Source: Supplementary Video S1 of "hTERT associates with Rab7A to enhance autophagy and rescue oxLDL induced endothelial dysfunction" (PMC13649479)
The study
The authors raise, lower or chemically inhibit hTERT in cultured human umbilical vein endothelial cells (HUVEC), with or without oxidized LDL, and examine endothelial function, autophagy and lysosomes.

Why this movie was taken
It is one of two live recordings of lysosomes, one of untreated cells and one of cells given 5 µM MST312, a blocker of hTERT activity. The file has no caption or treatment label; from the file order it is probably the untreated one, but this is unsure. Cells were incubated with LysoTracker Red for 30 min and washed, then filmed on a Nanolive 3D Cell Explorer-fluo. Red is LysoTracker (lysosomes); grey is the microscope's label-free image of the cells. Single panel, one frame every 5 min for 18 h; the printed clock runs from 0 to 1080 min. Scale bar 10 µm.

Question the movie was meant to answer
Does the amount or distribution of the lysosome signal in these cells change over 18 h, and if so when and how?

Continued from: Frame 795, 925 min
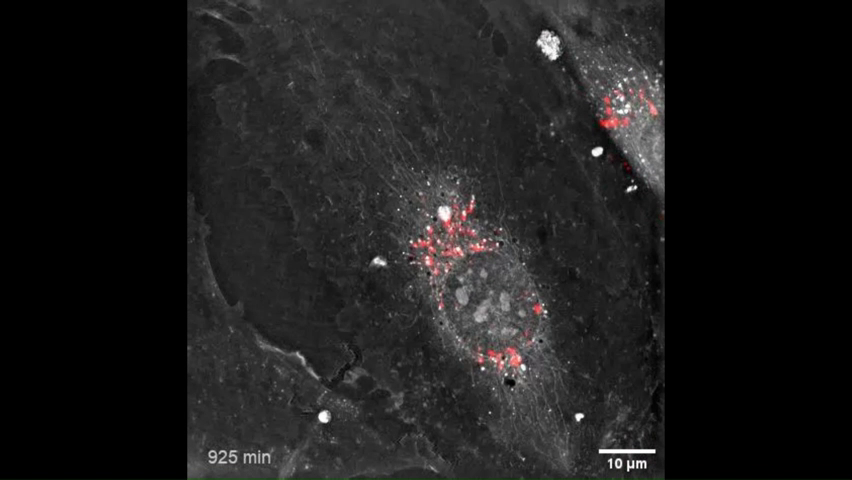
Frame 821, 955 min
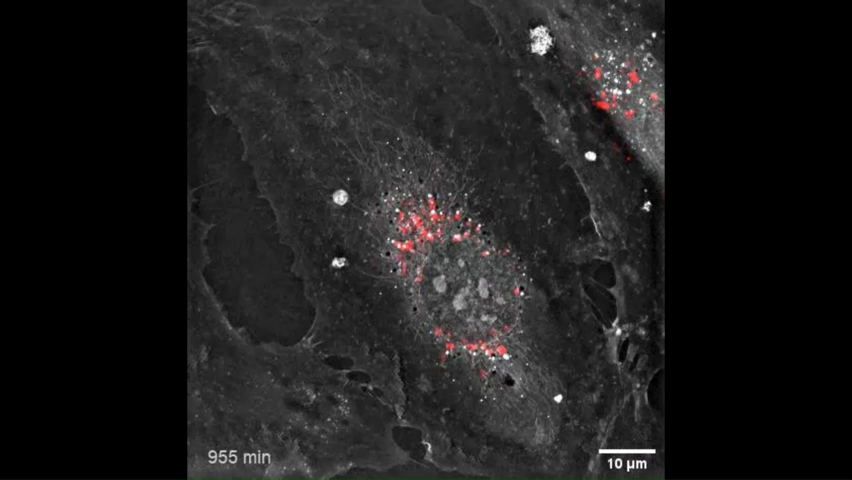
The central cell keeps creeping toward its front, its nucleus moving about 4-5 µm in 30 min, fastest at the end, while its contacts on both sides loosen. The large watery vacuole behind the nucleus hardly moves and falls further behind, so tail contents are not simply towed along.

The front lysosomes separate again into puncta by 930-940 min and form a broad cap by 955 min. The connected streaks of 925 min were therefore brief, favouring close packing or motion over a lasting tubular network. The rear cluster also loosens, into a row along the envelope by 950 min. The visible pool roughly holds its recent gain, at about 50-60 µm² near 16 h, twice the earlier plateau, while the upper-right neighbour's groups spread apart and stay bright.

The largest refractile body leaves the lysosome cloud, travelling about 18 µm, far more than the nucleus; it may be surface-bound debris.

From about 945 min, the resealed right border reopens into holes crossed by strands, as gaps also open at lower left, probably from contractile tension on the contacts.

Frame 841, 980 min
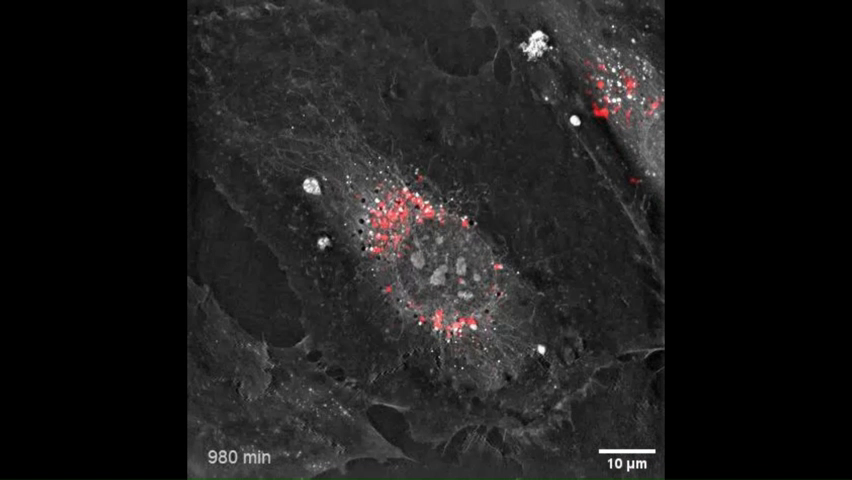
The central cell takes another short step toward its front and pulls in its tail. The nucleus advances about 6 µm, most of it by 970 min, then slows, while the rounded rear recedes roughly 10 µm, which shortens the cell body. Adhesion release and actomyosin contraction probably drive this. The large rear vacuole stays fixed until 975 min while the tail closes in on it, and is barely recognisable by 980 min; collapse, fusion or leaving focus could explain that.

The front lysosomes tighten from a broad cap into a dense cluster of separate puncta at the leading pole, as a few on the nuclear flank disappear or join them. Small watery vacuoles line its outer edge without enlarging. The rear row gathers into a compact group that follows the envelope. The visible LysoTracker pool grows further, from about 61 to 72 µm², matching the 3-4 h peak, and again mostly at the front. Shortening could pile lysosomes into a thicker region and account for part of this. The upper-right neighbour shows no matching rise.

The right border's holes close as its edge straightens, but a new gap opens at the upper border from about 965 min, first crossed by strands, so tension shifts between contacts.

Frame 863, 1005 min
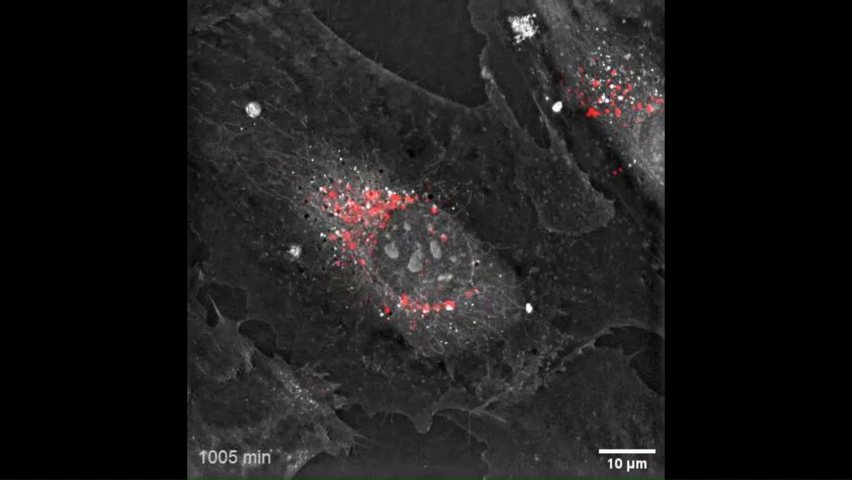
The central cell keeps advancing in short steps, its nucleus moving about 5 µm toward the front and turning by about 10° as its nucleoli tilt together. Its lysosomes reach forward as well: the dense front cluster lengthens into a wedge from about 990 min, extending among the probable mitochondria while its base hugs the envelope. Outward transport, probably kinesin-driven, or flow into the lamella could do this. The rear group scatters by 985 min, then regathers into one row along the envelope by 1000 min. Vacuoles stay small. The visible LysoTracker pool holds near 75 µm², so its spreading into a wedge is redistribution rather than further gain, and the upper-right neighbour's clumps separate further.

Tension opens the upper gap widely after 985 min, leaving a smooth concave margin, as expected of a contractile edge between anchored points. From about 995 min a rounded lobe advances about 1 µm/min across the central cell's right side, probably a neighbour's lamella overlapping it, while the left gap mostly closes.

The large refractile body wanders, first sideways then ahead, supporting surface debris over lysosomal cargo.

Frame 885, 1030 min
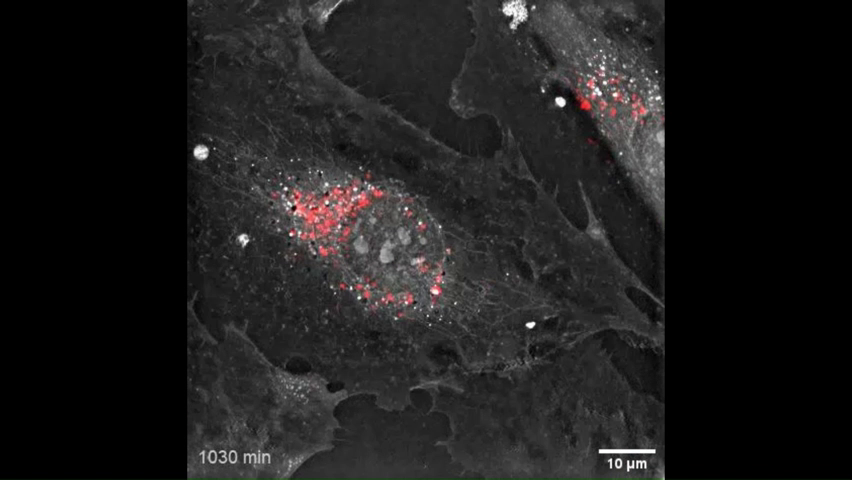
The central cell glides rather than steps: its nucleus moves about 6 µm toward the front at a nearly steady 0.24 µm/min, still turning by about 10°, and its front lysosomes keep pace. These loosen into separate puncta by 1015 min, then pack into a dense wedge again by 1030 min, so the clustering remains reversible. At the rear, a few LysoTracker bodies appear among the tail's threads at 1010-1025 min and are no longer visible there by 1030 min, while the row opens into an arc of puncta around the envelope. Transport along microtubules in both directions could do this, though drift out of focus is possible. The visible pool dips briefly while the cluster is loose, then reaches about 80-85 µm², above the 3-4 h peak; loosened, fainter bodies may simply be harder to see. The upper-right neighbour stays bright, and vacuoles stay small.

The tail's probable mitochondria stretch into long threads as the nucleus moves away, consistent with a rear still anchored.

The overlapping lobe is no longer distinct by 1010 min; a strand and dense knot slide down the right side instead, probably remnants of its retraction. The upper gap widens and new holes open below, so contractile tension persists.

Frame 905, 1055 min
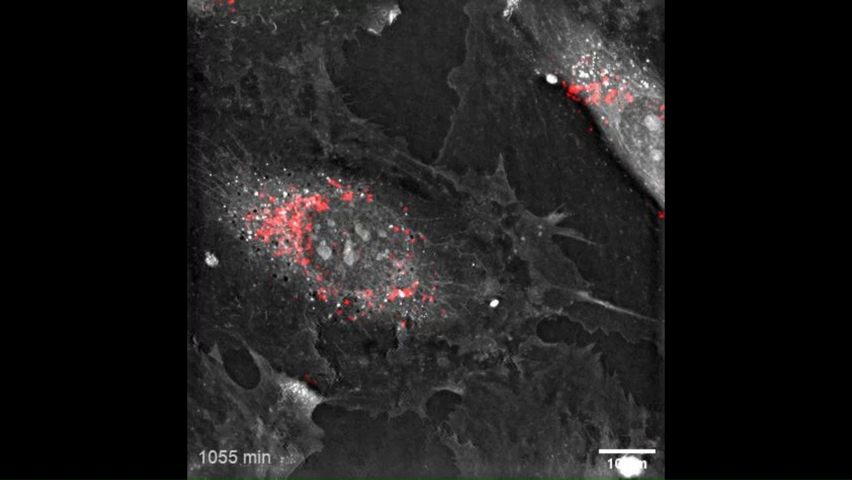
The central cell keeps gliding toward its front, and its lysosomes pack back against a nucleus that is still moving. The nucleus advances about 7 µm at roughly 0.28 µm/min, and its nucleoli tilt together by about 12°, so it continues to rotate slightly as the cell's path swings. The front wedge loosens into puncta by 1040 min, lines the leading envelope by 1045 min, and forms a dense crescent by 1055 min. Dynein-driven return is possible, or the nucleus may press into lysosomes that lag. The rear arc partly regathers beneath the nucleus, with a few bodies left toward the tail.

The visible LysoTracker pool grows to about 105 µm² at 17.5 h, the largest yet, with the trailing side now gaining too. Equal sharpness argues against refocusing, and the upper-right neighbour, whose signal per visible body hardly changes, argues against a brighter display. Vacuoles stay small.

The upper-right neighbour's separated lysosomes regather along one flank, mostly apart from its refractile granules, suggesting that many of those granules are not acidic lysosomes. LysoTracker-positive neighbours also enter at the edges, adding signal without new acidification.

The cell's right border becomes spiky after 1045 min, as retracting margins do, and ragged edges appear below the nucleus by 1055 min. Some smaller holes reseal meanwhile.

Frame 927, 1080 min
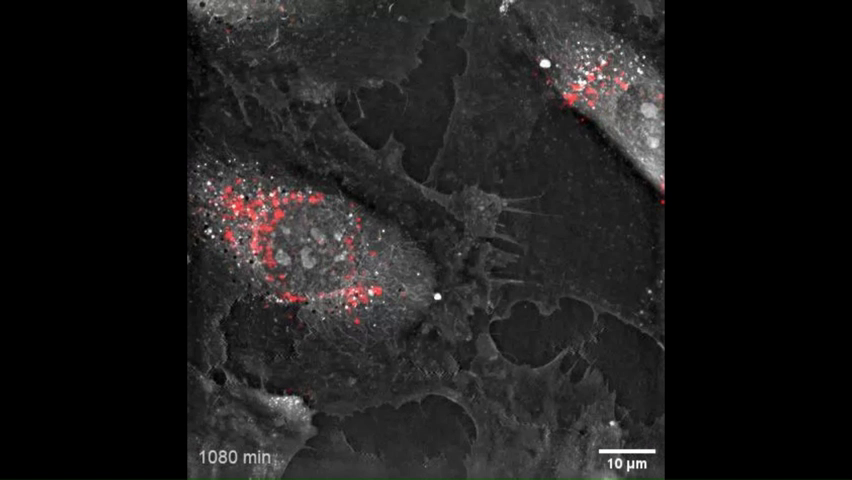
The central cell ends the 18 h still migrating, with its largest visible acidic lysosome pool. Its nucleus advances about 7-8 µm at roughly 0.3 µm/min. The rear rounds up from about 1070 min, and its probable mitochondria change from straight trailing threads to a curved mesh, as expected if the tail loses anchorage. The adjoining border recedes, leaving parallel retraction fibres, so contraction probably continues.

The front lysosomes loosen into puncta reaching toward the leading margin, with an arc left on the envelope; the rear ones keep a cluster and form a thin bar under the nucleus by 1080 min. The upper-right neighbour's lysosomes also spread off its flank. Lamella partly fills the upper gap from 1070 min, while gaps at lower right widen. The ragged edges noted below the nucleus vanish by 1060 min and return at 1080 min, so they may reflect focus or reconstruction.

This cell's LysoTracker area levels off near 105 µm². Over 18 h it fell early, surged at 2-3.5 h, declined to a long plateau at about 7-13 h, then rose roughly fourfold, so the pool changed in amount as well as place. Visible area does not measure lysosome number, pH or autophagic flux, nor settle which treatment was filmed.

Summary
Endothelial cells acidify lysosomes with a V-ATPase and move them along microtubules, so LysoTracker reports where acidic compartments lie and how much dye they hold. At 0 min the central cell kept modest puncta at both nuclear poles, among thread-like probable mitochondria. It then migrated and repeatedly repolarised. Its lysosomes gathered to one side by 120 min as the visible pool shrank, expanded strikingly back around the nucleus by 185 min and sorted to both poles by 240 min. The cell reversed at 355-375 min, and clustered lysosomes separated by 535 min. It turned at 570-640 min, then ran about 25 µm at 675-725 min, leaving retraction fibres. From about 745 to 830 min a lamella grew about 45 µm from the former rear, lysosomes gathered behind this new front, and the nucleus followed at 0.15-0.3 µm/min until 1080 min while the pool grew. Clusters tightened and loosened within 10-30 min, probably through opposing dynein and kinesin transport, both of which ARL8 can recruit to lysosomes (PMC9452499). Neighbours opened and resealed gaps and kept LysoTracker-positive lysosomes. No cell visibly divided or died.

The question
Both distribution and amount change, at least in the one cell followed throughout. Distribution is bipolar at 0, 240 and 675 min, then weighted toward the front from about 810-830 min. The central cell's LysoTracker area is about 15 µm² at the start, 6-9 at 60-120 min, 60-70 at 190-225 min, and 25-30 from about 400 to 800 min. It then climbs to about 42 at 870, 61 at 955, 75 at 1005 and 106 µm² at 1080 min. The fall after 225 min is real but not terminal, and the late fourfold rise is the largest sustained change. Sharpness and background stay steady from 870 min, and the upper-right neighbour's signal per visible body hardly changes in the last two hours, so focus or display scaling is an unlikely cause of the rise. Cell thickness, residual dye and autofluorescence remain possible. Whole-field totals mislead because cells enter and leave. In the paper's other recording the visible signal instead falls by roughly three-quarters or more between about 3 and 10.5 h. Because neither file is labelled here and each shows few cells, this contrast cannot be assigned to hTERT, and neither recording measures flux.

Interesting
1. The central cell's visible acidic pool rose about eightfold within 65 min (120-185 min) despite dye washout, and about fourfold again after 800 min. Swelling or reacidification may trap residual dye, or endocytic cargo may enlarge lysosomes. Watery vacuoles are a weak explanation, because they were also plain at 665-705 min with no gain. The rises are fairly sure, the cause is not. Test with fluorescent dextran, a ratiometric pH probe, LAMP1, an unstained control and full z-stacks.

2. Lysosomes kept to the nuclear poles when the cell reversed at 355-375 min, but favoured the new front after 810 min. Lysosomes may follow the nucleus and microtubule axis first, and protrusion later. The positions are fairly sure, the mechanism is speculative. Test by labelling microtubules and centrosome, confining cells on lines, and perturbing dynein or kinesin-1/Arl8.

3. The central nucleus's nucleoli become slightly smoother and their total visible area falls by about a fifth, while the resolved number changes little. Nucleolar activity may shift with ribosome synthesis or the cell cycle, but a different optical plane could hide parts. Confidence is low. Test with live fibrillarin or NPM1 in three dimensions, a cell-cycle reporter and nascent rRNA labelling.

